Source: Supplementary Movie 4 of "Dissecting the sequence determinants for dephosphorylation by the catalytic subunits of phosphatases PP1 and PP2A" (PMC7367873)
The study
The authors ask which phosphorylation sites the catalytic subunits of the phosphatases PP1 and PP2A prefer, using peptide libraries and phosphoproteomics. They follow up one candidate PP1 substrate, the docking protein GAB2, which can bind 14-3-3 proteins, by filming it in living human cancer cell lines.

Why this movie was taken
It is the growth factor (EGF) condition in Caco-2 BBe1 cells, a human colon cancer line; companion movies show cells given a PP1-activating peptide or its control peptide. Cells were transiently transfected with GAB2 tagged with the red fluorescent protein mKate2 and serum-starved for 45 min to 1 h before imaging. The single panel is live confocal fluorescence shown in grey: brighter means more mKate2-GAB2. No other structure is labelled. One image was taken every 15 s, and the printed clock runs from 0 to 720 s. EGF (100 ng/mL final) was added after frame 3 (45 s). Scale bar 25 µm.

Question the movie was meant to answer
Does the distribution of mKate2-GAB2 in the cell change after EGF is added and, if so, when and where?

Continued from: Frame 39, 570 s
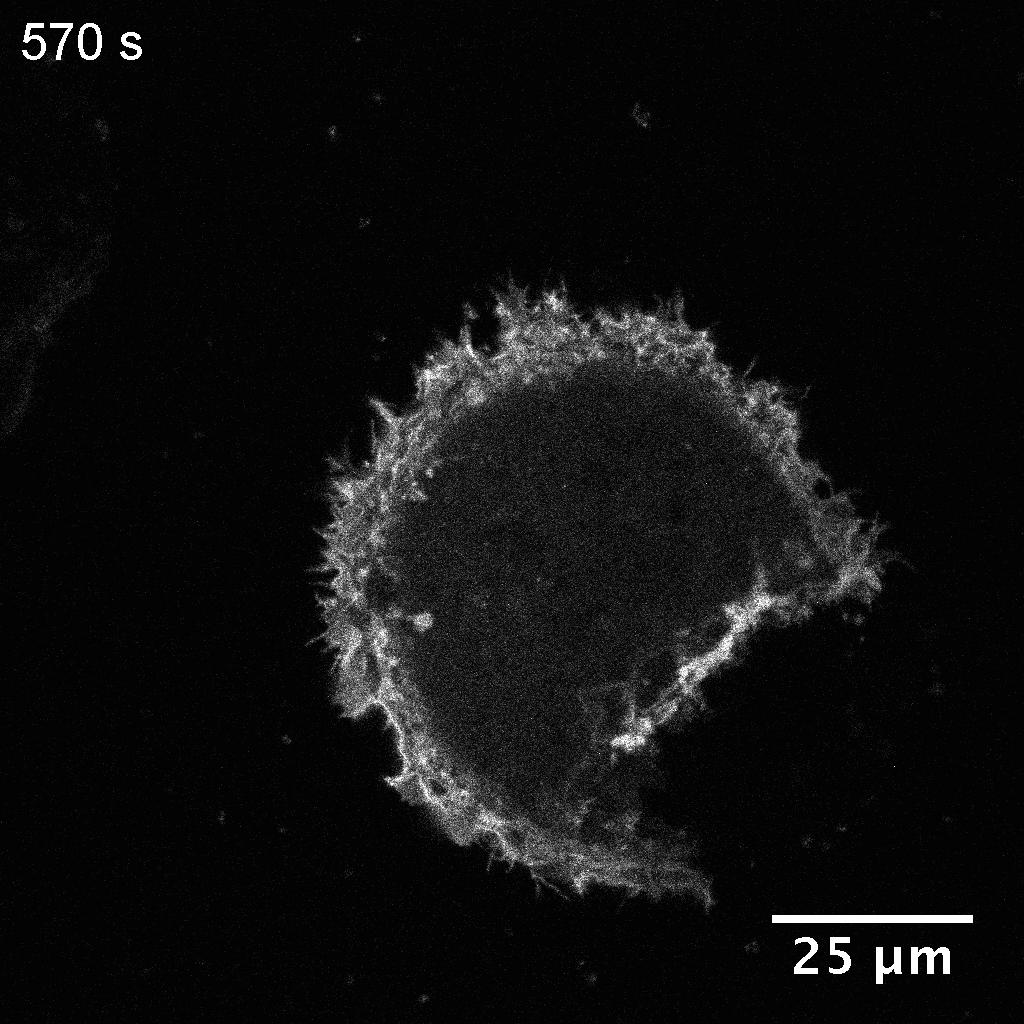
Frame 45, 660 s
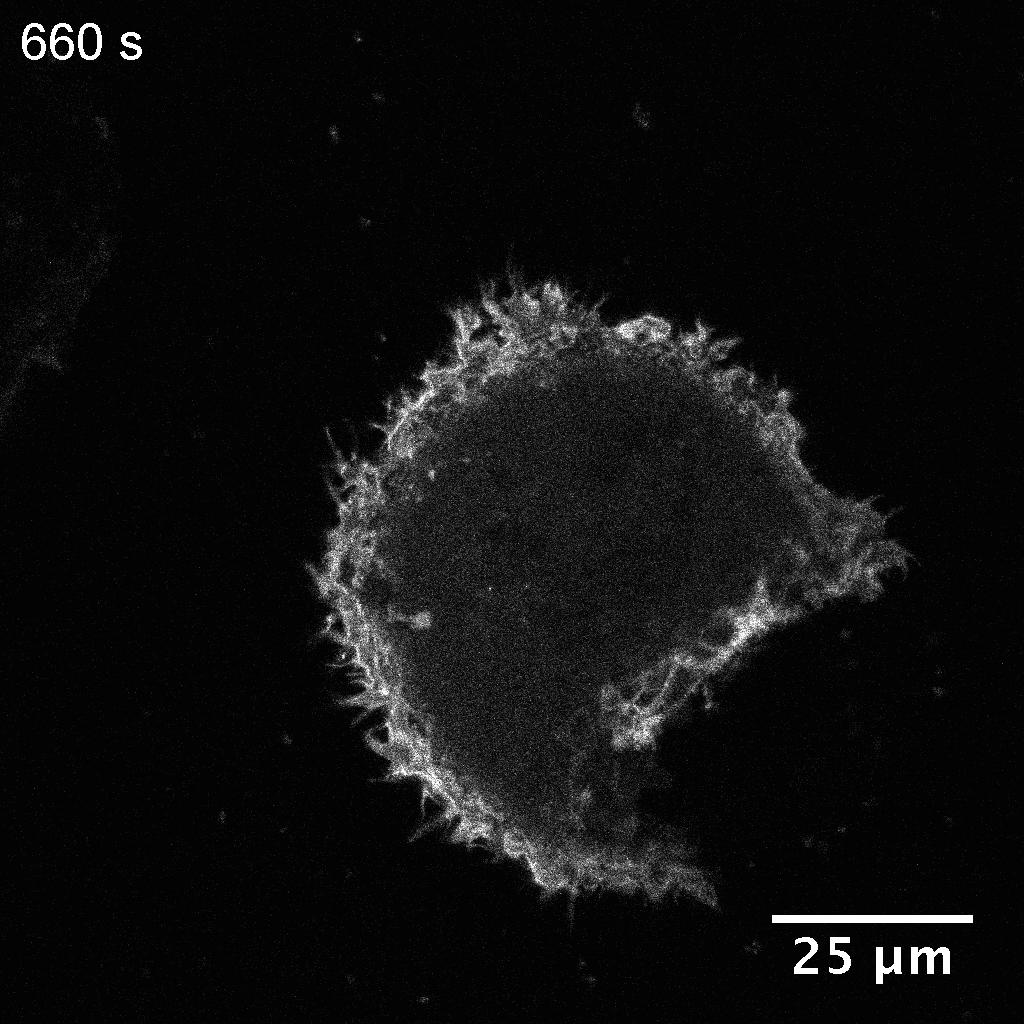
The cell still keeps most of its recruited GAB2 at the membrane more than ten minutes after EGF. The cytosol brightens by only about 5% between 570 and 660 s, so any release is slight, while the membrane itself keeps being refolded.

The clearest change is on the concave side. By about 600 s, the part of the compact GAB2 band furthest from the protruding corner has opened into separate strands with dark gaps between them, and by 660 s they form a mesh several micrometres wide. The loop around the old hollow narrows, brightens and joins this mesh, so its lining may be continuous with folded surface membrane. The band looks less intense as it spreads, so tight folding probably contributed to its earlier brightness; local loss of GAB2 remains possible.

On the outer margin, the veil near the stalked patch breaks into spikes by about 600 s, while the protruding corner fans out slightly. A bright, rounded loop appears by 645 s on the outer edge, roughly midway between the corner and the point opposite the concave side, and persists at 660 s: probably a curling ruffle or cup, with uptake not shown. The stalked patch stays anchored but has dimmed to about two thirds of its 300 s brightness, so GAB2 may be leaving it, or the patch may be slipping out of focus.

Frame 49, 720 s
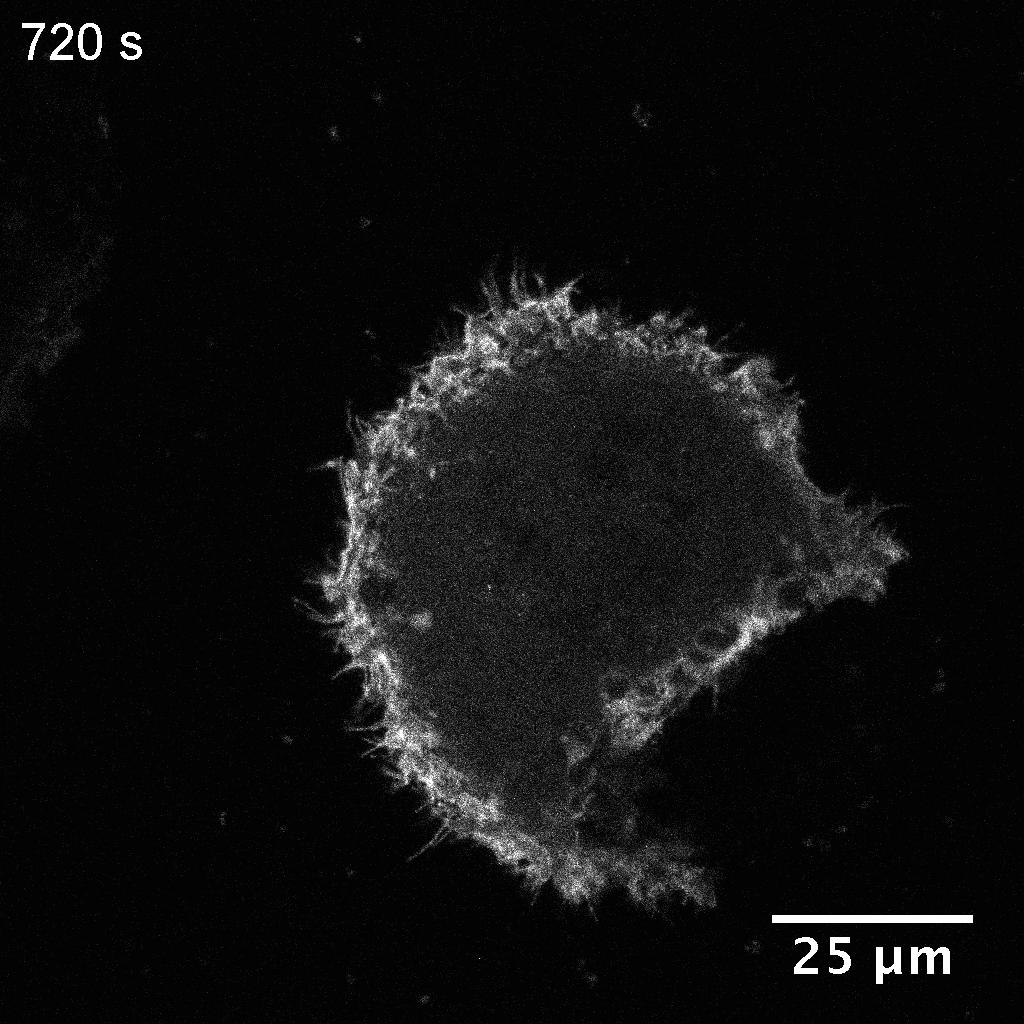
The cell ends the recording with most of its recruited GAB2 still at the membrane, about 11 minutes after EGF, but a small part is probably returning to the cytosol. The interior has regained roughly an eighth of the signal it lost, most of it since about 630 s, and the peripheral band is about 10% weaker than at 495 s. Debris on the glass keeps its brightness, so a lamp or focus drift is unlikely, though a change in cell thickness is not excluded. 14-3-3 feedback, falling PIP3 or receptor loss could each begin such a release; the movie cannot separate them.

On the concave side, the mesh rearranges from about 675 s into a row of rounded hollows, roughly 2 to 4 µm wide, along the inner face of a bright GAB2 band. Their round outlines and dark interiors make pockets or vacuoles a stronger possibility than simple strand-like folds. They could be macropinosomes or pre-existing organelles pressed against GAB2-rich membrane; one plane and no fluid marker leave this open, and none is seen moving inward.

The bright loop on the outer margin flattens by about 690 s and is lost into the edge by 720 s, as expected of a transient ruffle. Nearby spikes lengthen, probably filopodia or retraction fibres. The stalked patch remains in place but has dimmed to just over half its peak.

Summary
GAB2 waits in the cytosol as a docking protein and moves to the membrane when EGF activates its receptor, probably through GRB2 and PIP3 binding. In this starved Caco-2 cell, mKate2-GAB2 stays evenly spread until 60 s. A faint rim appears at 75 s, 30 s after EGF, and is strong by 90 s. The cytosol empties as the rim brightens: it has lost about a third of its signal by 150 s and half by 210 s, and levels off a little above 40% of rest from about 345 s, as expected if capture and release come into balance. The concave side responds later, from 135 to 150 s, and builds a nearly continuous band by 360 s.

The cell also reshapes its edge, probably through Rac-driven actin. Broad veils spread to about 240 s and fall back until about 345 s; spikes then lengthen, and veils return in local bursts from about 405 s while the footprint slowly grows. From about 600 s the concave band loosens into a mesh, then rounded hollows. Most recruited GAB2 is still peripheral at 720 s, but the cytosol has regained roughly an eighth of what it lost, mostly after 630 s.

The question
Yes: GAB2 shifts from the cytosol to the cell periphery after EGF. The 0 to 60 s frames give the baseline, 75 and 90 s show onset, 150 and 210 s the emptying cytosol, 390 and 570 s persistence, and 720 s a slight return. The free outer margin responds first and the concave side later.

The movie answers when and where clearly for this one cell. It answers only partly whether EGF is the cause, because it contains no vehicle control. The companion Caco-2 movie with the control peptide, added in the same way, shows no shift through 720 s, so adding medium is unlikely to be enough; with the PP1-activating peptide GAB2 shifts only after several minutes. Whether GAB2 binds the plasma membrane itself is also only partly answered, because no membrane marker is present and folding adds brightness. This movie does not test PP1 or 14-3-3.

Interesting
The concave side lags the outer margin by about 45 to 60 s. EGF access, receptor density or PIP3 build-up may differ there, perhaps beside an invisible neighbour. I am fairly sure of the lag but unsure of its cause. Fluorescent EGF, a PIP3 sensor and a membrane dye imaged together would test it.

GAB2 stays at the edge while veils form and collapse repeatedly. Recruitment may therefore not depend on any one protrusion, and actin may cycle under steady signalling. I am moderately sure. Blocking Arp2/3 or Rac should stop ruffling but spare recruitment; adding a PI3K inhibitor after recruitment would test whether PIP3 holds GAB2 there, and FRAP whether it exchanges.

The late cytosolic rise may be the start of feedback release. In other work, phosphorylation that depends on PI3K and AKT lets 14-3-3 bind GAB2 and uncouple it from the receptor complex (PMC2747914). My confidence is low, because the rise is small and from one plane of one cell. A longer recording of wild-type GAB2 beside a mutant lacking the 14-3-3 sites would test it.

GAB2 lines a hollow beside the concave edge that was already there at 0 s, and a stalked patch inside the outer margin appears at 105 s, stays in place to 720 s and dims late. Both may be pockets or folds of surface membrane rather than travelling endosomes, but my confidence is low. Z-stacks with membrane, endosome and fluid-uptake markers would decide, and would also show whether the late concave-side hollows are macropinosomes.

